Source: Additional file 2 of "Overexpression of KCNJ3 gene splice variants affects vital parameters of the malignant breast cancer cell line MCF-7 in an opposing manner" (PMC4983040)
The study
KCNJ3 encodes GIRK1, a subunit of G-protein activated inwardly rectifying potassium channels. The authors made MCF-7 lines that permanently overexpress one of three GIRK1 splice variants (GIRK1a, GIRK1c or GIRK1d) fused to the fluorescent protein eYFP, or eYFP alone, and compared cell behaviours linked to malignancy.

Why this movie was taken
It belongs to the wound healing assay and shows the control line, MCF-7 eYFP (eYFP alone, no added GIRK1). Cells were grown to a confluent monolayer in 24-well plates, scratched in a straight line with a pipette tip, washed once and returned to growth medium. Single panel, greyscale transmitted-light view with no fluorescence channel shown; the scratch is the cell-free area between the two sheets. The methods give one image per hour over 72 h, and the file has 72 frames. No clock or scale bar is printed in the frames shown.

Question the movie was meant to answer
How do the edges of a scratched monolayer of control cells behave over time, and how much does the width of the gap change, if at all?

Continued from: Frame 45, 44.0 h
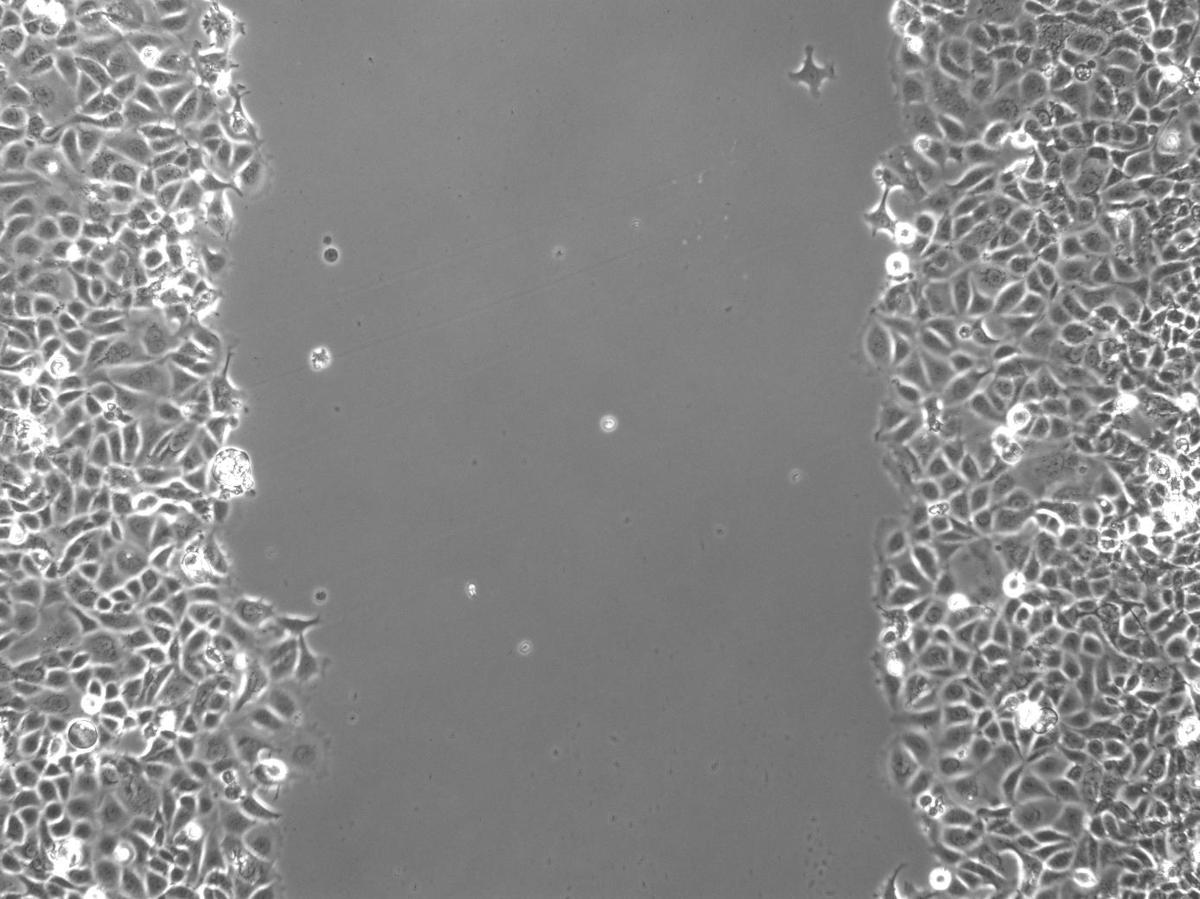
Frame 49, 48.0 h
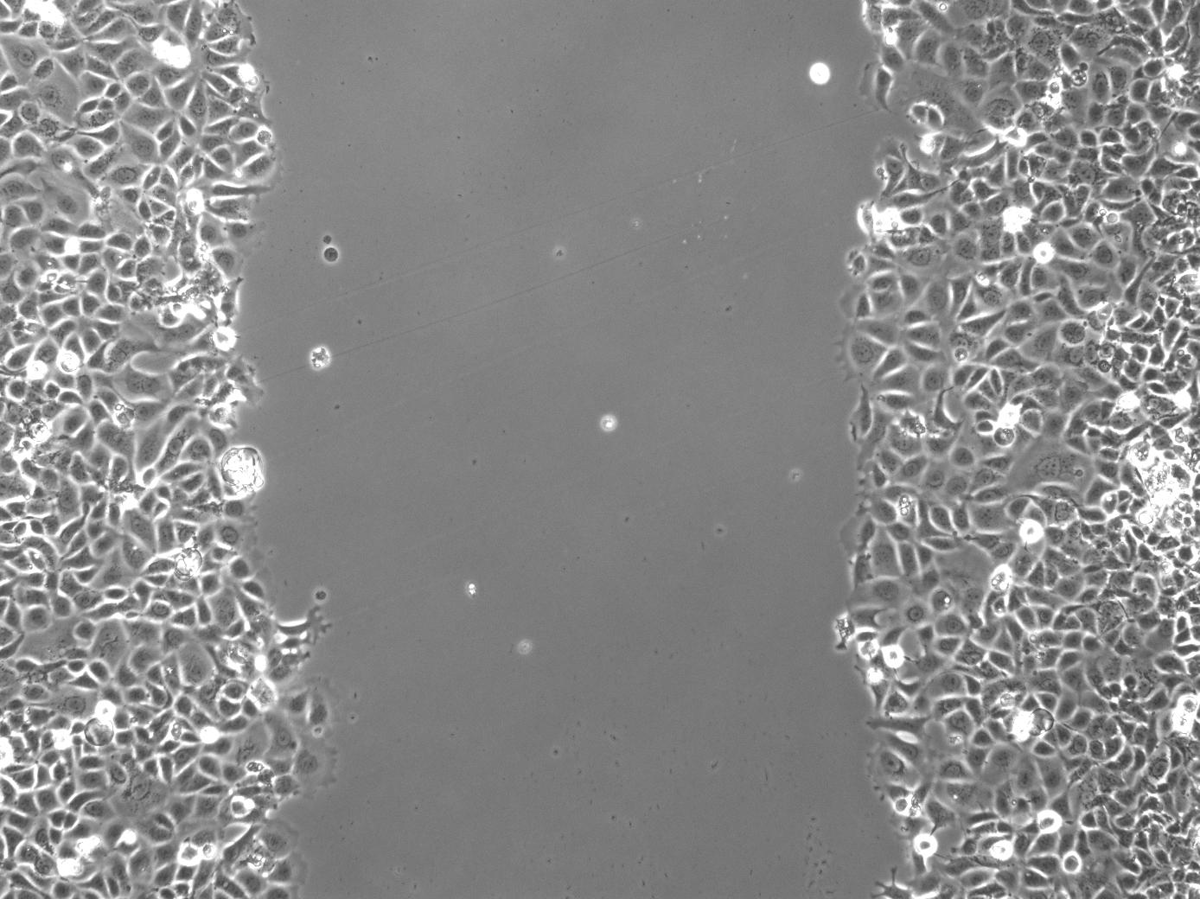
Both sheets resume closing the wound cohesively, taking about 6-7% off the remaining gap in four hours, nearly twice the pace of the pause before. The right-hand edge gains most, straightening as its shallow bays fill and flat leaders extend thin rims. Deeper in that sheet, a very large, flat cell stays almost in place while the edge moves on. The advance therefore falls off with distance from the wound, so the front rows must spread or rearrange to cover new ground.

On the left, the thin upper strip moves forward again with cells packed behind it. The once-detached group splits for a time, with one spiky cell set apart from 45 h, then draws together into a small spiky cluster by 48 h, while flattened cells below it spread broad lamellipodia. The grainy clump at this margin is rounding into a smooth-rimmed, swollen body.

The lone cell retracts its arms by 45 h, rounds over 46-47 h and is a bright sphere by 48 h. This could be mitotic rounding, or detachment and death. Some bright round bodies inside the right-hand sheet last all four hours, too long for a typical mitosis, so bright round cells alone overstate division.

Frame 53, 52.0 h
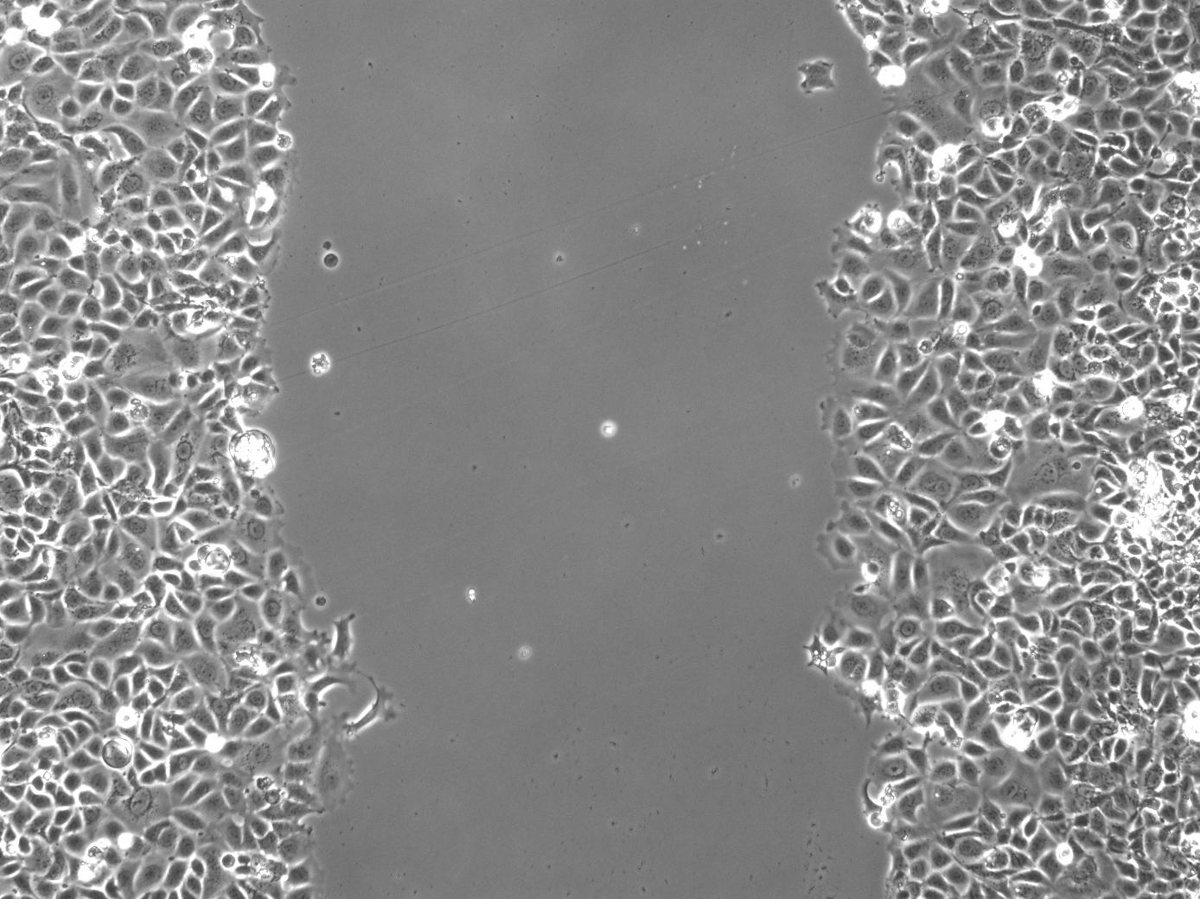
The lone cell in the gap has divided, which settles the question in my last note: its rounding was mitotic, not death. The bright sphere of 48 h becomes a paired body by 49 h and re-spreads by 50–52 h as what looks like two joined daughters with pointed corners. A cell can therefore enter and complete mitosis without neighbours, yet the daughters stay together and hardly travel. A round cell near the lower right-hand front likewise becomes a bright pair at 51 h and flattens by 52 h, so division is probably adding cells close to the edge.

Both sheets keep closing at the recent pace, taking about 6–7% off the remaining gap. Right-hand leaders advance on thin lamellipodia through mid-front, while the large flat cell behind stays put. A cleft below them opens around 50–51 h and narrows by 52 h. On the left bulge, spiky leaders stretch out again, arching around new spaces by 52 h, as if outpacing their followers once more.

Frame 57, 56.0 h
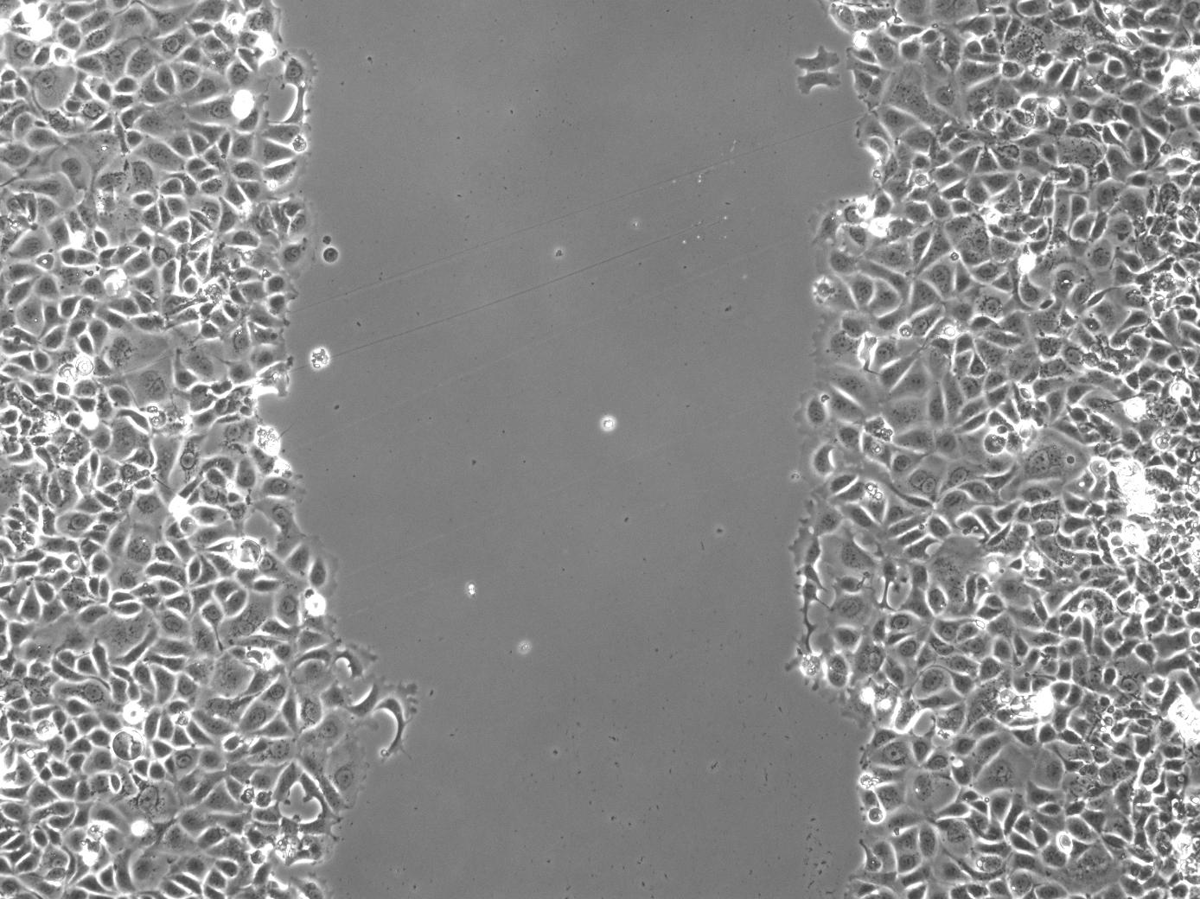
The fronts close faster than in any other interval, removing about 9% of the remaining gap in four hours, while edge cells stretch and their followers fill in behind them. On the right, the grainy, spiky leader extends a long arm at 53 h, and by 54 h stretched cells form a strand along the margin around open spaces. Flat cells behind spread into most of that space by 56 h, so the strand probably gives way to its followers rather than breaking loose. The large flat cell deeper in the sheet still hardly moves.

The left bulge's spiky leaders draw in by 54 h, then stretch farther out by 56 h with new spaces behind, as if protrusion and recoil alternate. A cell in the lower right-hand sheet rounds at 54 h, is paired at 55 h and flattens by 56 h, probably another division. At the left margin the grainy clump, by now swollen into a smooth, vacuole-like ball, collapses to a small remnant between 55 and 56 h; it was probably a fluid-filled mass of damaged cells that burst. The older swollen cell persists intact behind the front. The two isolated daughters elongate side by side, still joined, while the sheet approaches them.

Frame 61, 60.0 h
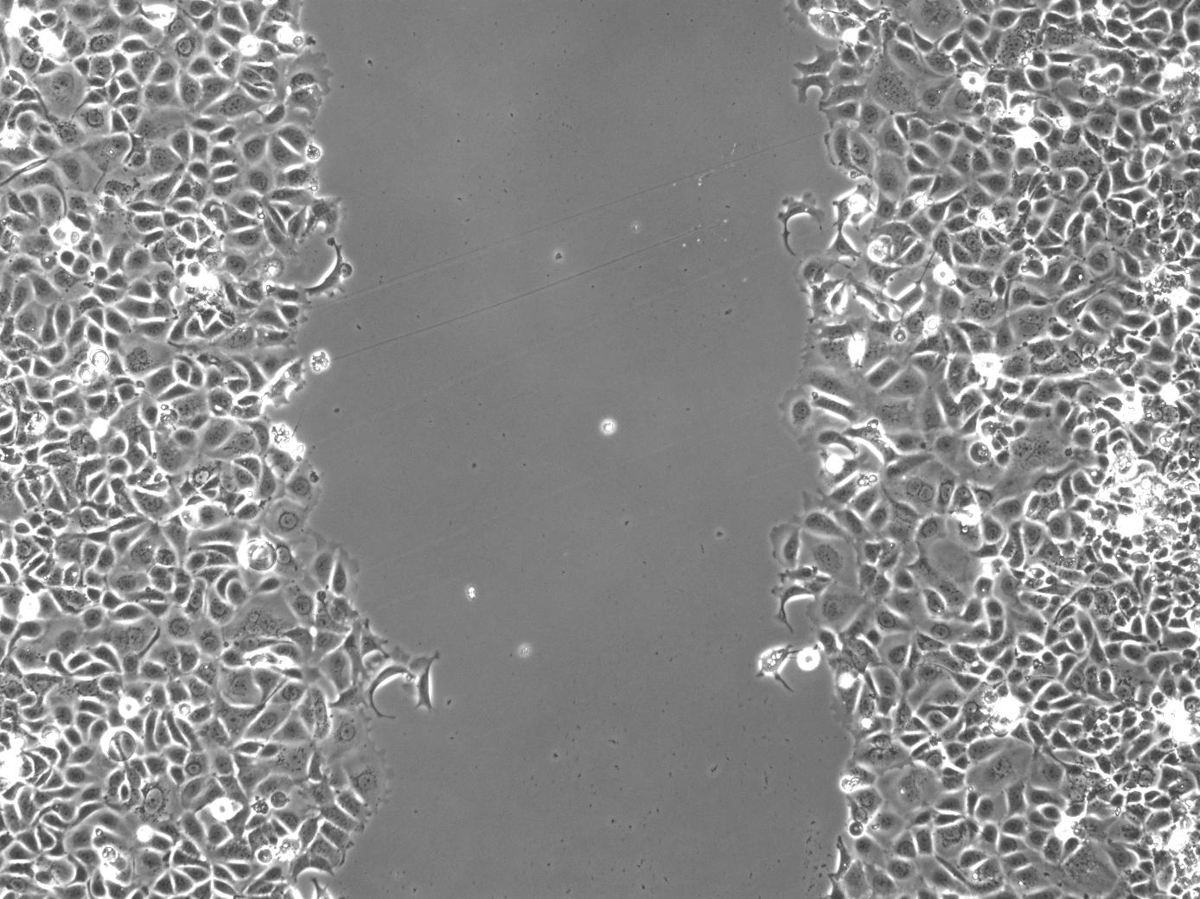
Both sheets keep closing, taking about 7% off the remaining gap in four hours, back near the average pace. The two isolated daughters rejoin the epithelium because the right-hand sheet reaches them: they stay almost in place and are in contact with its margin from about 57 h. This strengthens the view that cells lacking followers make little net progress.

The strand along the right-hand front breaks up rather than being wholly absorbed by its followers, as I suggested at 56 h. Its middle draws in to an arched, spiky cell, while the grainy leader pushes ahead with a companion from 58 h. By 60 h a bright sphere sits where the companion was and the pair barely touches the sheet; the sphere may be entering mitosis, but detachment or death is possible.

New arched leaders appear on the upper parts of both margins, and the left bulge's leaders keep reshaping without net gain. Meanwhile the flatter cells below that bulge advance on broad, thin rims, so steady spreading probably achieves more than spiky protrusion.

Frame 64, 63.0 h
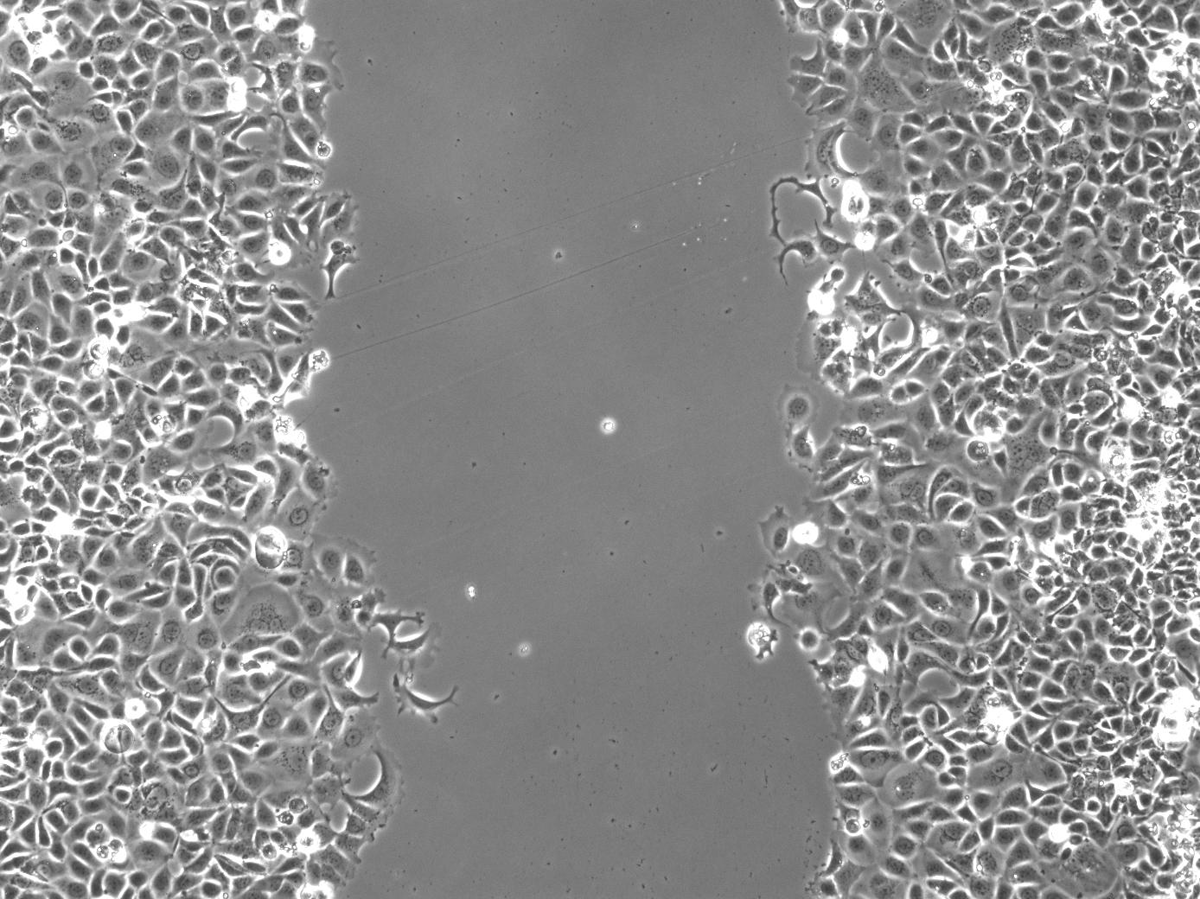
Both sheets keep closing slowly, taking roughly 5% off the remaining gap in three hours, but their leaders are straining the connections behind them. On the right, the grainy leader briefly separates at 61 h, trailing only a fine thread that is probably a retraction fibre or stretched tether. It gains almost no ground and rounds up by 63 h as the sheet draws near, so separation again does not become dispersal. Its bright companion is gone from its side by 61 h, when bright cells sit at the nearby margin; it probably rejoined the sheet, but whether it divided is unclear.

Higher up, an arched leader stretches into a thin loop around bare substrate. The left bulge's leaders lengthen into a chain whose tip is barely connected by 63 h. Even the flatter cells below open a crescent-shaped space behind their front, so the steady spreading I favoured at 60 h can also outpace followers. A bright, round edge cell on the right at 63 h may be mitotic.

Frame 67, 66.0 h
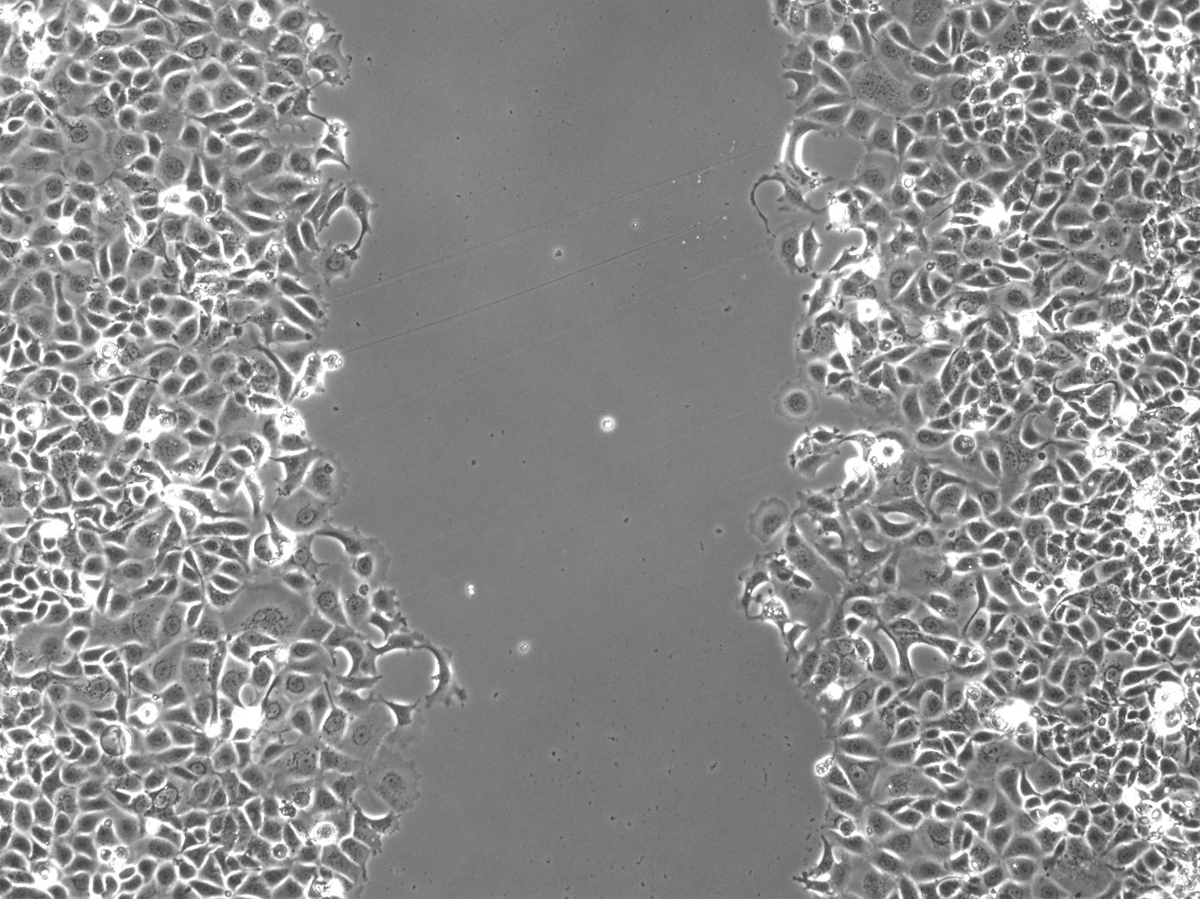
The sheets recapture their leaders again while still closing slowly, at roughly 4–5% of the remaining gap in three hours. The grainy cell that had rounded up alone is back against the right-hand front by 64 h and spread within it by 66 h, so its rounding did not lead to division or death. The left bulge's chain shortens by 65 h, then stretches into an arch joined to the sheet at both ends by 66 h. Below it, the flatter cells close most of their crescent-shaped opening and spread a broad lamellipodium.

Strain reappears elsewhere. Higher on the right, the thin loop draws into a curved cell with a long arm, while the opening above it widens behind a thin strip. At mid-front, cells contract into bright shapes at 65 h, then partly spread around a new space. Beside them, a cell with a rim all around it stays put, probably because it is unpolarised. The bright edge cell of 63 h is gone by 64 h, possibly after dividing.

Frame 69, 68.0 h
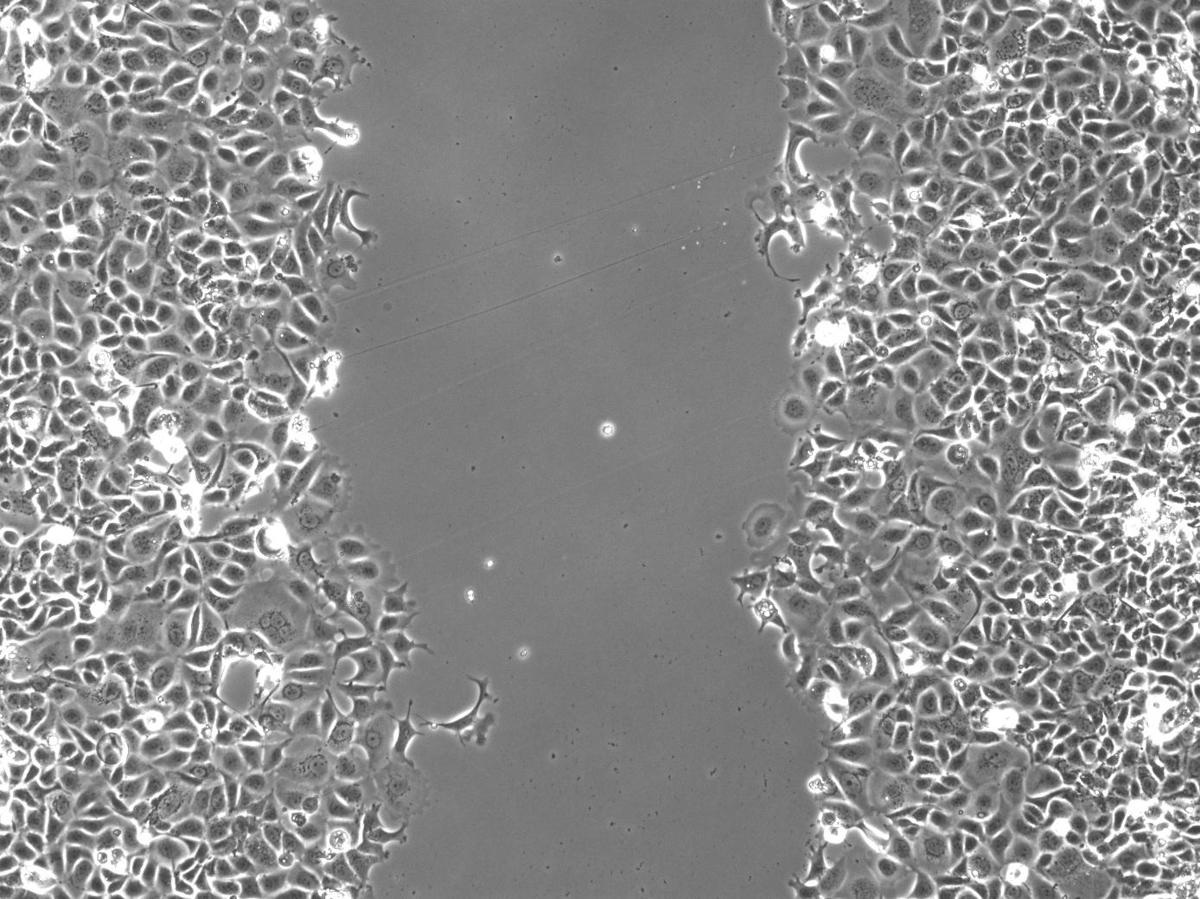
The leaders keep pulling against their connections while net closure stays slow, only a few per cent in two hours. The left bulge's arch loses its upper attachment between 67 and 68 h, and its tip cells move outward, held to the sheet only by a slender arm to a spiky cell below. One tether has probably failed under tension, but the group has not escaped. The smaller arch higher on that margin also opens at its lower end, with cells packed close behind.

A smooth-rimmed hole opens well behind the left front by 67 h and persists at 68 h, with bright, contracted cells at its rim, and another gap lies farther up among bright cells. Contraction or local cell loss could explain both, so strain may not be confined to the edge.

On the right, followers fill the mid-front space and narrow the upper opening. Two cells there, not just the one I noted, keep all-round rims and hardly advance.

